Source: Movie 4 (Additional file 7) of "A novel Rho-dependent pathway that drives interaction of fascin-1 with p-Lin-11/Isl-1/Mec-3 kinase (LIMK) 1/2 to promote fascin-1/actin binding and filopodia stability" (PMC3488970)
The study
The authors use cultured cells, including SW480 human colon carcinoma cells migrating on laminin, to ask whether Rho signalling and the LIM kinases LIMK1/2 regulate fascin-1, an actin-bundling protein found in filopodia (thin protrusions at the cell edge).

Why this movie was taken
It is the control for movies of cells expressing normal or mutant GFP-LIMK1. A live SW480 cell transiently expresses GFP alone (green, not fused to another protein) and mRFP-fascin-1 (magenta, reports where fascin-1 is). The large left panel is the merge, labelled GFP and RFP-fascin; its white box is 15 × 15 µm. The right panels enlarge the box in single channels, in grey: GFP above, RFP below. Confocal time-lapse, one image every 2 s; the printed clock (min:s) runs from 00:00 to 02:22.

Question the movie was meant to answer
In a control cell, where is fascin-1, and how do the filopodia at the cell edge behave over about two minutes?

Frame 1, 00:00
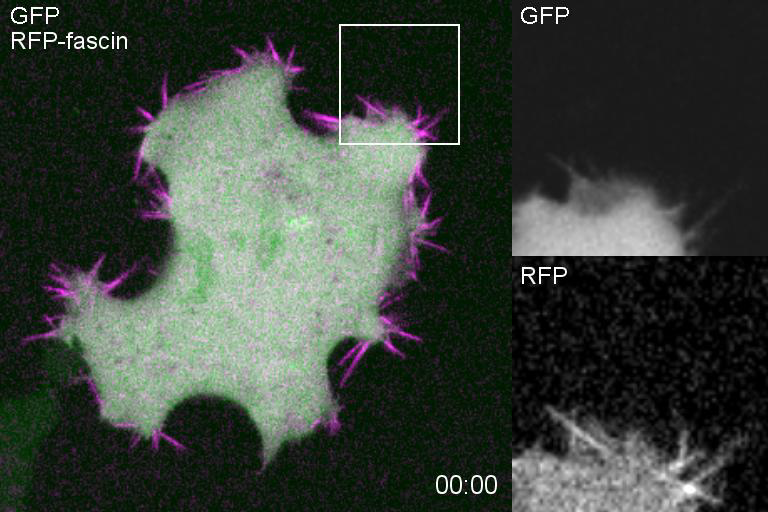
This SW480 carcinoma cell, spread on laminin, supports its edge with actin, and fascin-1 helps to build the filopodia there. In filopodia generally, actin filaments grow at the tip while fascin cross-links them into a tight parallel bundle stiff enough to push out the membrane. Retrograde flow and disassembly oppose that growth, so length reflects a balance. Fascin also moves between bundles and cytoplasm, and phosphorylation at Ser39 inhibits its actin bundling (PMC7698196). The study asks whether Rho and LIM kinases, best known for inhibiting cofilin, also regulate fascin; this cell, with GFP alone, gives the baseline.

At the start, fascin already occupies many radial bundles, crowded on the convex lobes and sparser along the smooth concave arcs between them, which are probably under tension between adhesive corners. Free GFP reports accessible volume: in the boxed slanting filopodium it reaches only about an eighth of its cell-body level, whereas mRFP-fascin reaches about four fifths, so fascin is truly concentrated on bundles, alongside a diffuse cytoplasmic pool. In the boxed lobe, GFP dims over a thin lamellar margin; that one fascin bundle, roughly 5 µm long, slants across it, and several others spread from two bright foci at the corner, perhaps shared roots. One frame cannot show which are growing.

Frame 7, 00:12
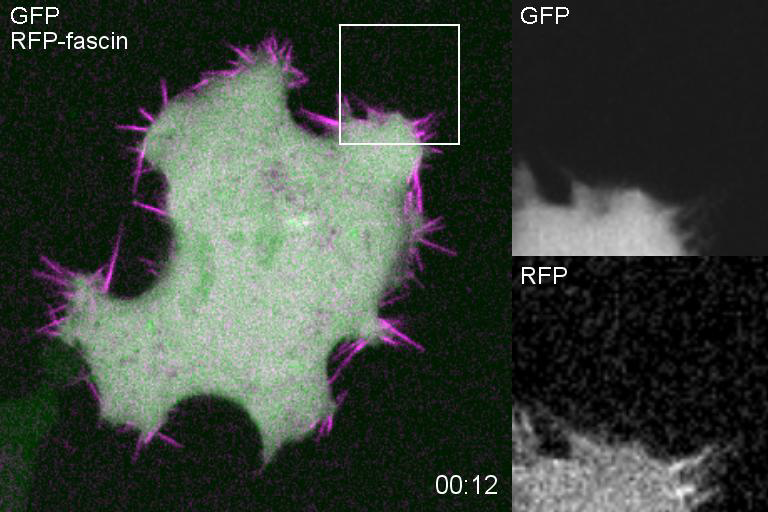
The control cell remodels its filopodia within seconds while its body stays put: lobes and concave arcs hold their outline as the fascin bundles reorient, dim and drop out. In the boxed lobe, the slanting fascin bundle is sharp for the first few seconds, then becomes short and blurred. The dim GFP margin it crossed narrows, so this stretch of lamella has probably retracted or folded back into thicker cytoplasm. Next to it, across a small gap, a GFP-filled protrusion carrying several short fascin bundles rises about 2 µm, mostly between 00:04 and 00:10.

At the left-hand lower lobe, one long filopodium over the concave arc swings about a fixed root through roughly 35° in 12 s, frame by frame, and ends standing steeply. Free filopodia in other cells turn at about 0.4° per second on average (PMC8960877), so this sweep is fast, as if the root were being turned or the tip were unattached. Its visible length jumps from about 6 to more than 8 µm between 00:08 and 00:10. Filopodia of fibroblasts and other cells extend at only about 0.05–0.1 µm/s (PMC4167701, PMC5651867), so the rod probably also tilts into the confocal plane. Likewise, a bundle that fades may have left the plane rather than lost its fascin.

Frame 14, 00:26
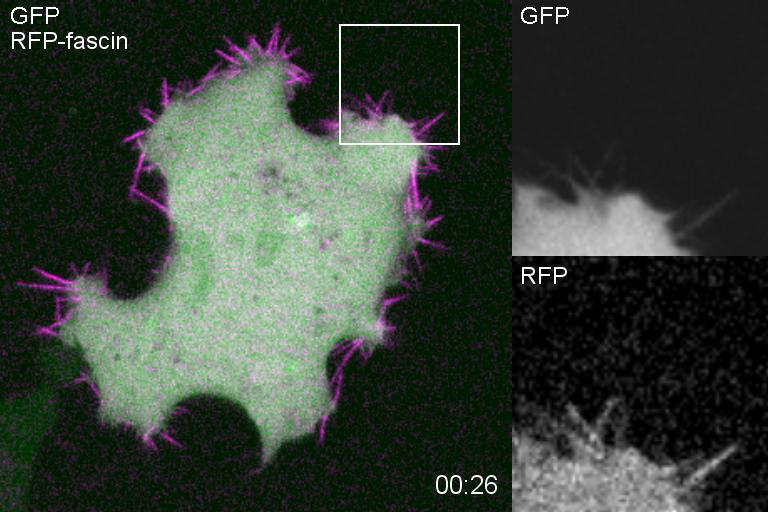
The control cell turns over its filopodia faster than its cell body moves, with fascin marking both new spikes and losses. In the boxed lobe, the raised protrusion sinks back and the gap beside it largely closes; then two converging fascin bundles, about 3–3.5 µm long, become sharp by 00:26 after faint spikes appear in GFP from about 00:22. Fascin may be loading onto young actin cores, or the spikes may be tilting into the plane. At the corner, the bright foci disperse and short neighbours fade, leaving one straight filopodium of about 4 µm, which GFP already shows in the first ten seconds and again from 00:20. So this filopodium persists while its neighbours turn over.

The steep filopodium over the left-hand arc, about 8 µm long, stands almost upright until 00:18, then dims from its tip downward and is gone by 00:26. Its loss of several micrometres within seconds is too fast for ordinary tip disassembly, so it probably leans out of plane. The lower right lobe similarly loses its long outward bundles by 00:20. On the upper left arc, two filopodia swivel until their tips touch, from about 00:16. In the lower-right notch, bundles from the two facing edges line up end to end from about 00:20. Filopodia of one cell can therefore reach each other across a concave arc.

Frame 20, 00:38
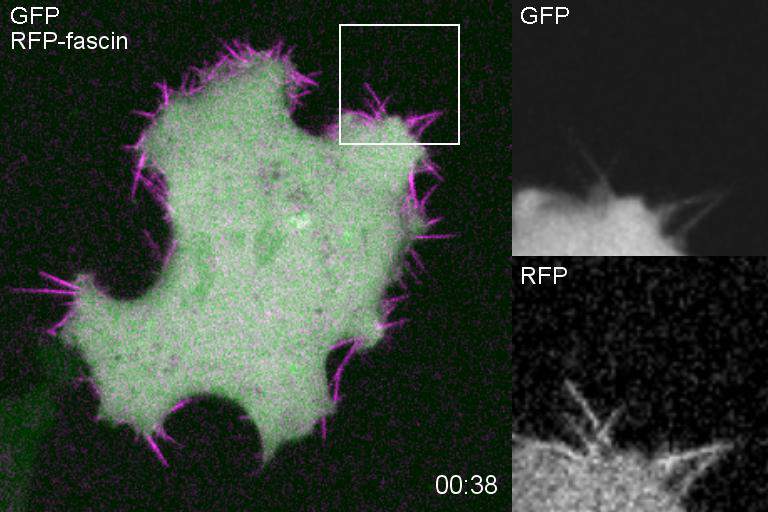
The control cell keeps swivelling its filopodia and recruits them into contacts while its body stays still. In the boxed lobe, a fascin bundle that stands off the edge at 00:28 tips down steadily, lying almost flat along the margin by 00:36–00:38; this gradual sweep supports rotation about the base, probably driven by flow of the actin network holding its root. Beside it, a spike of about 4 µm sharpens within roughly 4 s in both GFP and fascin, which favours tilting into the plane over fascin loading onto an existing core.

At the corner, a nub seen in GFP becomes a second fascin-rich filopodium whose tip meets its neighbour's by 00:34–00:36, their bases about 2 µm apart. Touching tips may adhere, but overlap within the optical section is possible.

The longest filopodium on the left-hand lobe keeps its length of 8–9 µm, apart from one dim frame at 00:28, so assembly and retrograde flow are nearly balanced in it. On the upper left arc, the touching pair does not simply part: from about 00:28 the lower filopodium's contact slides along its partner's shaft towards the root, as it folds down against the arc. In the lower-right notch, the end-to-end bundles still form a curved chain about 8 µm long. Another fascin spike appears farther down the upper left arc by 00:36.

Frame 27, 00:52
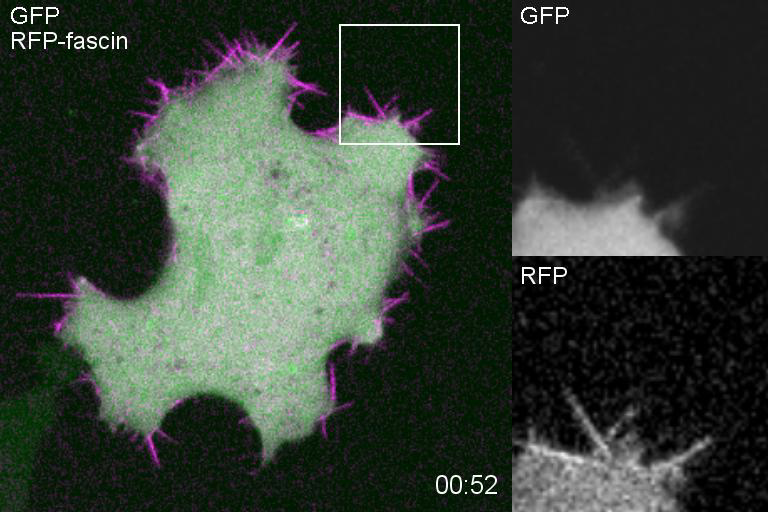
The control cell now shows that some filopodia persist while neighbours merge, retract or disappear, so turnover is individual rather than cell-wide. In the boxed lobe, the left-leaning filopodium keeps its roughly 4 µm length, its angle and its sharp fascin signal for 14 s. Its GFP stays faint and flickers without a steady trend, as expected if fascin is held on actin while little free cytoplasm fits inside. A shorter filopodium leans the other way from nearly the same root, and the bundle that had tipped over remains as a bright fascin streak along the margin.

At the corner, the touching pair becomes one filopodium by 00:40, with a brighter fascin-rich base until about 00:42. The two may have zippered together, as filopodia do when their tips meet in other cells (PMC7296148), though the lower one could have left the plane. The survivor swings outward by 00:44, then loses about 1 µm by 00:48 and holds that length, so the loss is brief and may include tilting. Dim GFP spreads beside its base, perhaps a small lamellar veil.

On the left-hand lobe, the longest filopodium stays near 9 µm but sweeps through more than 10° by 00:48 and starts to swing back, while its upper neighbour swings up and fades to a stub by 00:50. The long spikes also disappear from the upper left arc, while a roughly 5 µm bundle appears on the top lobe at 00:50.

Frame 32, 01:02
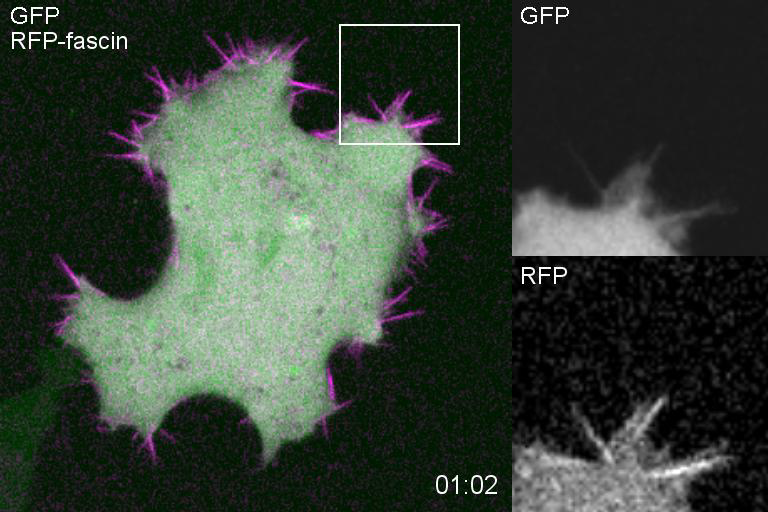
The control cell now adds filopodia and, in the boxed lobe, pushes a small veil of cytoplasm out with them. A second, outer fascin bundle appears at 00:54 beside the short right-leaning one already there, and the two run roughly parallel by 00:56. The outer tip then advances in every frame, about 2 µm in 8 s, while GFP fills the space between the bundles and the inner one blurs into it. This steady advance favours real extension, probably tip assembly plus branched actin pushing the web between the bundles, though it is faster than the 0.05–0.1 µm/s reported for filopodia of other cells (PMC5651867, PMC4167701), so some tilting could add to it. The left-leaning neighbour's fascin dims and shortens slightly, and the corner filopodium straightens, regains length and shows a second, fainter strand, so shortening there was reversible.

On the left-hand lobe, the longest filopodium swings back through its starting angle, then drops from about 8 to 4 µm between 00:56 and 01:02. That is 0.7 µm/s, too fast for ordinary retraction, so it probably leans out of plane. Its upper neighbour, faint at 00:52, is back at nearly 5 µm by 00:56, too fast for growth; it had probably only left the plane. Spikes also return along the upper left edge.

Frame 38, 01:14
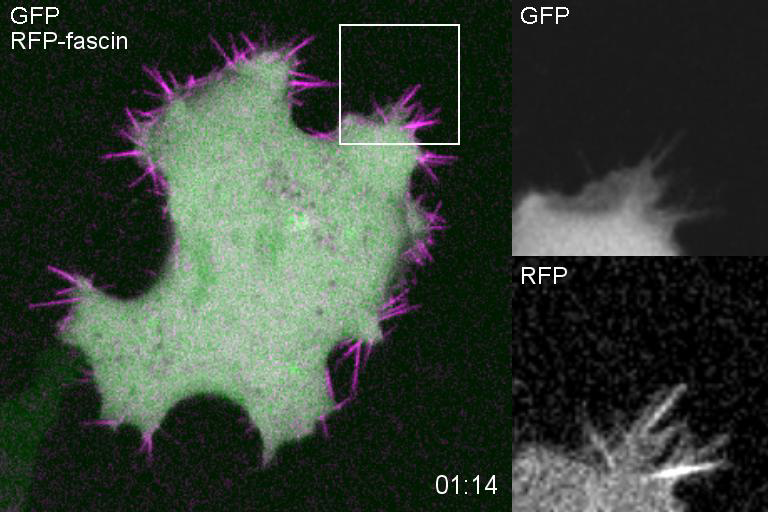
The control cell now turns its filopodia and veil into a broader protrusion, while its body stays still. In the boxed lobe, the outer bundle advances steadily by about 1.5 µm in 12 s, a rate possible for tip assembly. Its parallel partner fades, and GFP-containing cytoplasm spreads sideways from the web. The left-leaning filopodium is sharp until about 01:10, then shortens and dims as this thin veil reaches its base, so it is probably being absorbed or tilted. The two corner strands diverge; the lower keeps the stronger fascin signal and is now the brightest bundle in the box. From about 01:10, short, curved fascin bundles rise from the edge between the outer filopodium and the corner, with GFP spikes beside them, so new filopodia are starting there.

On the left-hand lobe, the lower filopodium returns from about 4 to 7–8 µm within 2 s at 01:04, on the line it held before, so it had leaned out of plane rather than retracted. It then shortens slowly, by less than 0.1 µm/s, as expected if retrograde flow slightly outpaces tip assembly. At the lower right, a long bundle points down into the notch from 01:06. By 01:14, about 7 µm long, it meets a filopodium from the opposite side, a possible contact across the concave edge.

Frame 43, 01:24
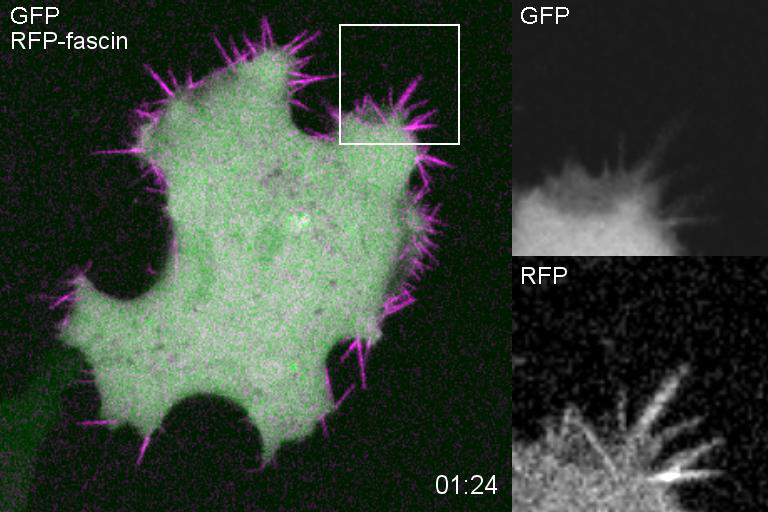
The control cell now spreads a thin lamellar veil across the boxed lobe, probably by branched actin assembly, while fascin bundles persist as ribs within it. GFP-containing cytoplasm extends along the lobe, giving it a scalloped margin with short spikes. The left-leaning filopodium sharpens again by 01:18 and ends as a bundle of about 4.5 µm largely embedded in the veil, so the membrane advanced around it. In spreading fibroblasts too, lamellipodia advance along filopodia and overrun their adhesions (PMC4167701). A shorter bundle meets its tip by 01:24, and a new small spike rises beside it from 01:20.

The outer filopodium gains about 1 µm in 10 s, compatible with tip assembly. Its parallel partner is still visible until 01:18, then the pair becomes one thicker bundle, perhaps zippered by fascin. Between it and the corner, one of the young curved bundles straightens into a filopodium of about 3 µm by 01:18–01:20. The corner pair now shares a bright base.

On the left-hand lobe, the long filopodia shorten gradually until 01:20, then fade abruptly, so retraction and tilting probably both act. In the lower-right notch, the long bundle stays in contact with its opposite neighbour until about 01:20 and swings off it by 01:24, so the contact was temporary.

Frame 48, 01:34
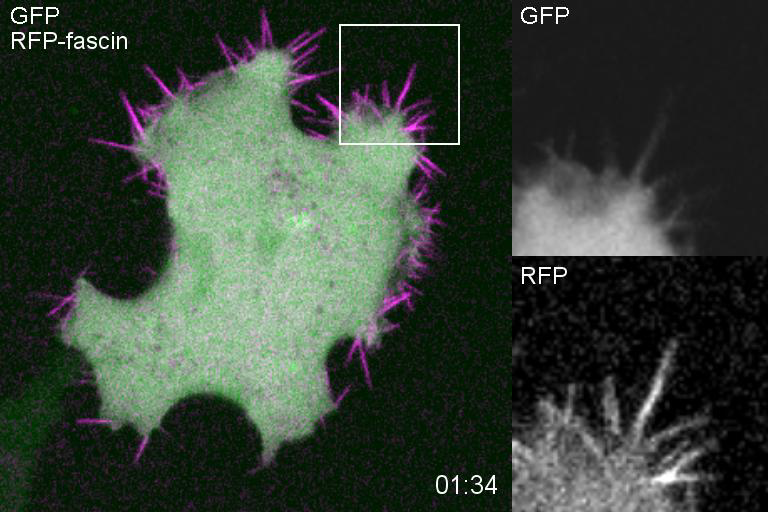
The control cell goes on spreading its veil while filopodia extend and swivel, but the advance is now one-sided. In the boxed lobe, the GFP margin moves out by about 0.7 µm in 10 s on the side facing the neighbouring concave arc, and slips back by about 0.3 µm beside the outer filopodium. So the filopodium lengthens just where its veil is withdrawing, and the two kinds of protrusion are not tightly coupled here. That filopodium, broad at 01:24, becomes one slim, sharp fascin bundle by 01:26, consistent with the suggested zippering, although tilting into focus could do the same. It gains about 1 µm in 10 s, compatible with tip assembly, while rotating by 10° or so towards upright. Its small neighbour lengthens to about 3 µm and thickens from 01:32. The embedded left-leaning bundle becomes faint and broken by 01:34 as an upright spike stands beside it. The corner pair keeps its fascin-rich base, but the lower strand shortens.

At the upper left corner, a filopodium of about 6 µm emerges between 01:26 and 01:30, too fast for growth alone, while its horizontal neighbour swings upward gradually. In the lower-right notch, the long bundle moves farther from the opposite edge.

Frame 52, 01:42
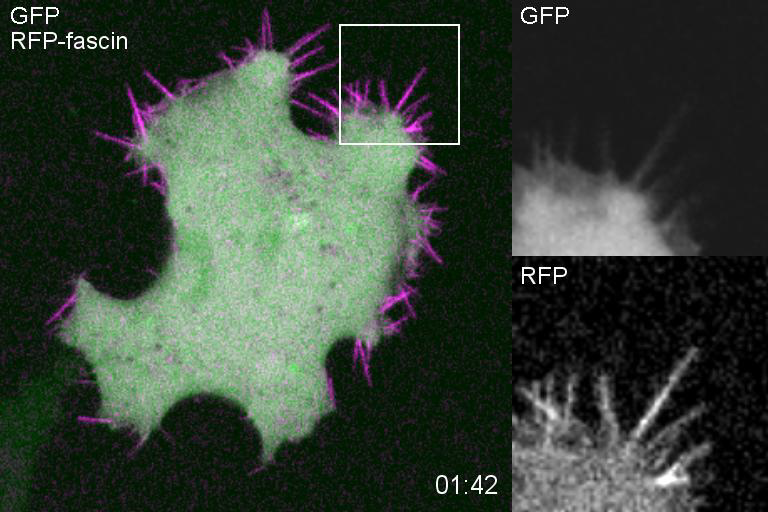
The control cell now stops lengthening its main boxed filopodium and moves it as a stiff rod, which fits tight fascin cross-linking. The filopodium holds 6–7 µm and nearly the same angle until 01:40, then swings outward by roughly 10° within 2 s, reversing its earlier drift towards upright. So abrupt a pivot about a nearly fixed base is more than ten times the average turning rate reported for free filopodia (PMC8960877). It is hard to attribute to steady actin flow; release of a tip attachment or an external push is possible.

The thick neighbour narrows without lengthening, so its filaments probably come closer together or into focus. Farther along the lobe, the veil reaches its widest by about 01:40, having advanced another 0.5 µm towards the concave arc. Several upright spikes sharpen there in both GFP and fascin from 01:38 and cross a persistent left-leaning segment, so that bundle was not simply replaced. At the corner, a small GFP-containing veil spreads as the lower strand shortens into the fascin-rich base.

On the lower left lobe, a downward filopodium of about 4.5 µm dims and shortens by about 1 µm between 01:40 and 01:42, by retraction or tilting.

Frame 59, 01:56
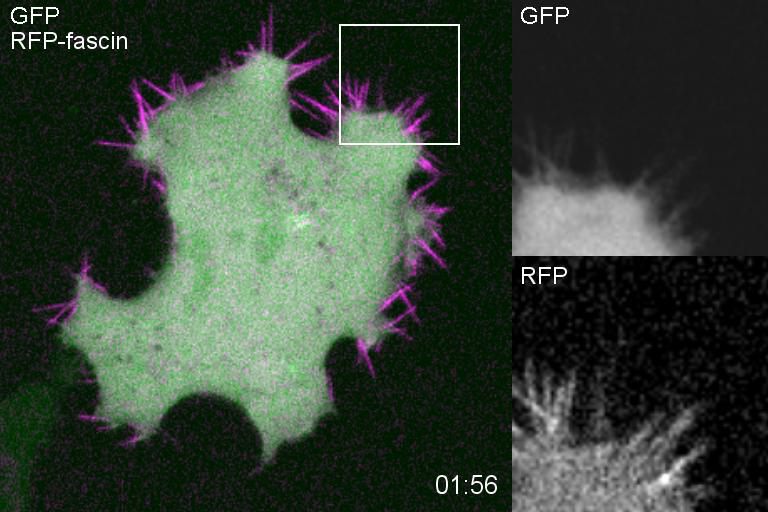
The control cell loses its main boxed filopodium abruptly, apparently without disassembling it first. The filopodium stays about 6 µm long, moves slightly upright by 01:46, then swings outward by roughly 10° by 01:52–01:54. This back-and-forth motion suggests a stiff rod on a mobile base, and makes a single release of its tip, as I suggested, less likely as a full explanation. Its fascin dims by 01:54, and the shaft is gone from both GFP and fascin at 01:56. Retraction would need about 3 µm/s, so it probably tilted out of plane; a faint stub by its old base could be its remnant. The slanted filopodium between it and the corner, in place since about 01:18, stays, so neighbouring filopodia have separate fates.

The inner neighbour first leans farther over, then turns upright and nearly loses its fascin signal, but keeps a faint GFP trace. Farther along, several fascin bundles gather into a fan with a bright common base by 01:56, probably because actin flow draws their roots together. The thin GFP margin beneath them holds until about 01:48, then recedes by 0.3–0.5 µm, so the veil has started to retract. On the left-hand lobe, a spike of about 4 µm stands up from the tip between 01:48 and 01:50, too fast for growth alone, then shortens.

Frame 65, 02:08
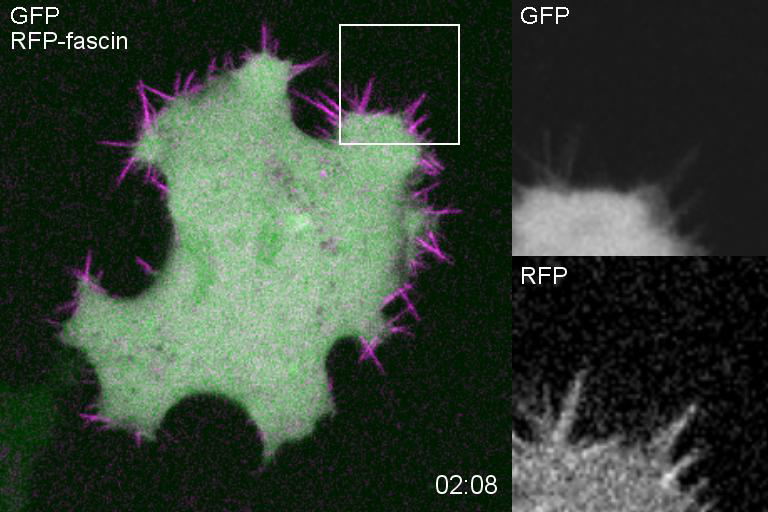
The control cell now trims the boxed fan to one dominant filopodium, while its body and the tips of its surviving filopodia stay nearly still and its veil withdraws. Two of the fan's strands give way to one thicker fascin bundle by 01:58, probably by zippering. It stays close to 4 µm long, so tip assembly and retrograde flow are about balanced. Its left-hand neighbours lose most of their fascin signal by 02:06, yet GFP still shows a faint spike there at 02:08, so at least one protrusion was not simply retracted; fascin loss or tilting could explain this. The GFP margin beneath recedes by another 0.4–0.6 µm and then settles, ending the cycle of veil spreading and retraction.

The slanted filopodium next to the lost one consolidates and keeps its tip in place, as does the fascin-rich focus at the corner. The long filopodium itself does not return.

On the left-hand lobe, the sideways filopodia shorten or tilt away. On the concave arc beside it, mostly bare since about 00:26, a fascin spike lengthens in every frame from 01:58 to roughly 3.5 µm at 02:08, so even that edge can grow a bundle. At the upper left corner, two filopodia touch at their tips from about 02:00. In the lower-right notch, two bundles now cross.

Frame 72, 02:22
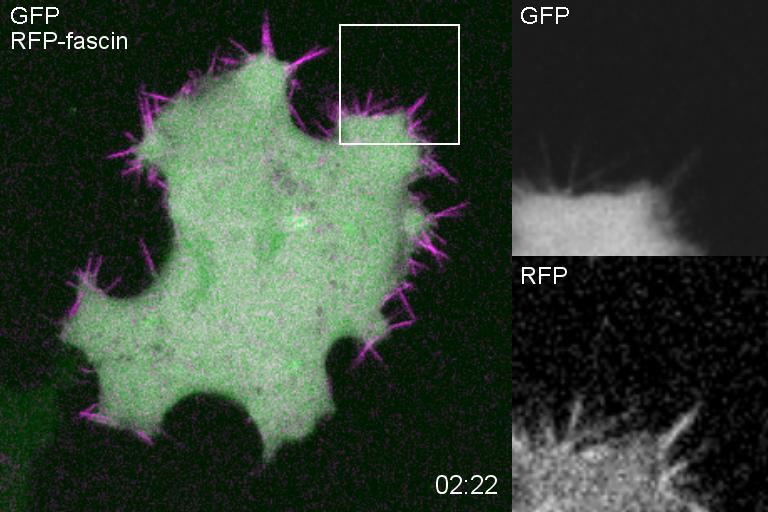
The control cell ends the movie still turning over its filopodia around a nearly fixed body. In the boxed lobe, the fan's dominant filopodium stays between 4 and 5 µm long as it swings outward by about 15° from 02:08 to 02:12, while a second fascin strand separates from its shaft. So the zippering I suggested was reversible, or the strands had only overlapped. The long filopodium is gone by 02:16, probably tilted out of plane, and a spike of roughly 2.5 µm sharpens there by 02:20. GFP still shows thin spikes where fascin is weak. Near the corner, the slanted filopodium keeps its tip and slims into one straight rod; visible for about a minute, it has outlasted its neighbours.

On the left-hand arc, the fascin spike reaches about 4.5–5 µm and stands more upright; its average gain, about 0.1 µm/s, suits tip assembly, though rotation may contribute. At the upper left corner, the two filopodia keep their tip contact to the end, about 20 s in all.

As a baseline, this cell concentrates fascin on filopodial bundles above a diffuse cytoplasmic pool. Its filopodia extend, pivot, join and vanish individually; many change within seconds, while a few last tens of seconds or more.

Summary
Filopodia in this SW480 cell are thin protrusions stiffened by fascin-bundled actin. In filopodia generally, tip assembly competes with retrograde flow and disassembly. Here, fascin marks radial bundles from 00:00, mainly on convex lobes and corners, while the cell body hardly moves. The bundles turn over individually. In the boxed lobe, filopodia pivot and touch by 00:38, and one corner pair becomes a single filopodium by 00:40. From 00:54 an outer filopodium extends at roughly 0.1–0.25 µm/s, reaching 6–7 µm by about 01:36, while a GFP-containing veil spreads around its base, probably by branched actin assembly. The veil is widest at about 01:40 and has withdrawn by about 02:04. The filopodium swings like a rod from 01:42 and disappears at 01:56, whereas its slanted neighbour lasts from about 01:18 to the end. Other bundles gather into a fan, are trimmed to one dominant filopodium by 02:08, and partly separate again by 02:12. Elsewhere, filopodia sweep through tens of degrees and touch tip to tip for 15–20 s. Many appearances and losses are too fast for assembly or disassembly alone, so tilting through the confocal plane probably contributes; one filopodium on the left-hand lobe fades and returns within seconds on the same line.

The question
The movie answers the question clearly for location and partly for dynamics. Fascin is concentrated along filopodial bundles, above a diffuse cytoplasmic pool: in boxed filopodia it reaches about 0.8–1.25 times its cell-body level, free GFP only 0.06–0.17, so this is not simply cytoplasmic filling. Filopodia extend, shorten, swivel, join, separate and vanish within seconds to tens of seconds, while lobes and arcs keep their places (compare 00:00, 01:14 and 02:22). The boxed fascin pattern is largely replaced within 30–60 s. In the companion movie of a GFP-LIMK1 cell it hardly changes over the same time, but that is one cell each, and the images differ in noise. True lifetimes and growth rates remain uncertain, because one confocal plane cannot separate disassembly from tilting. This movie alone cannot test regulation by Rho or LIM kinases.

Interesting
1. The main boxed filopodium swings by about 10° within 2 s (01:40–01:42), then vanishes at nearly full length by 01:56; another sweeps by about 40° in 18 s (00:00–00:18). A mobile base, tip release, outside force or twist in the actin shaft could move them. I am confident of the swings, but not their cause. In MCF7 cells, depleting myosin Va, Vb or X slows filopodial rotation (PMC8960877), so fast volumetric imaging with and without these motors would test this.

2. GFP still shows thin spikes where fascin is weak (02:06–02:22). Protrusions may outlast their fascin, or the weak signal may reflect tilting or noise. My confidence is low to moderate. Three-dimensional imaging of membrane, actin and fascin would decide.

3. Concave arcs carry less fascin just outside the edge than convex lobes, by about 2.5-fold between the extremes, although a spike reaches 4.5–5 µm on the left-hand arc by 02:22. Edge tension or curvature may limit filopodia. The uneven distribution is clear; the mechanism is a guess. Laminin micropatterns with set curvature, combined with contractility inhibition, would test it.

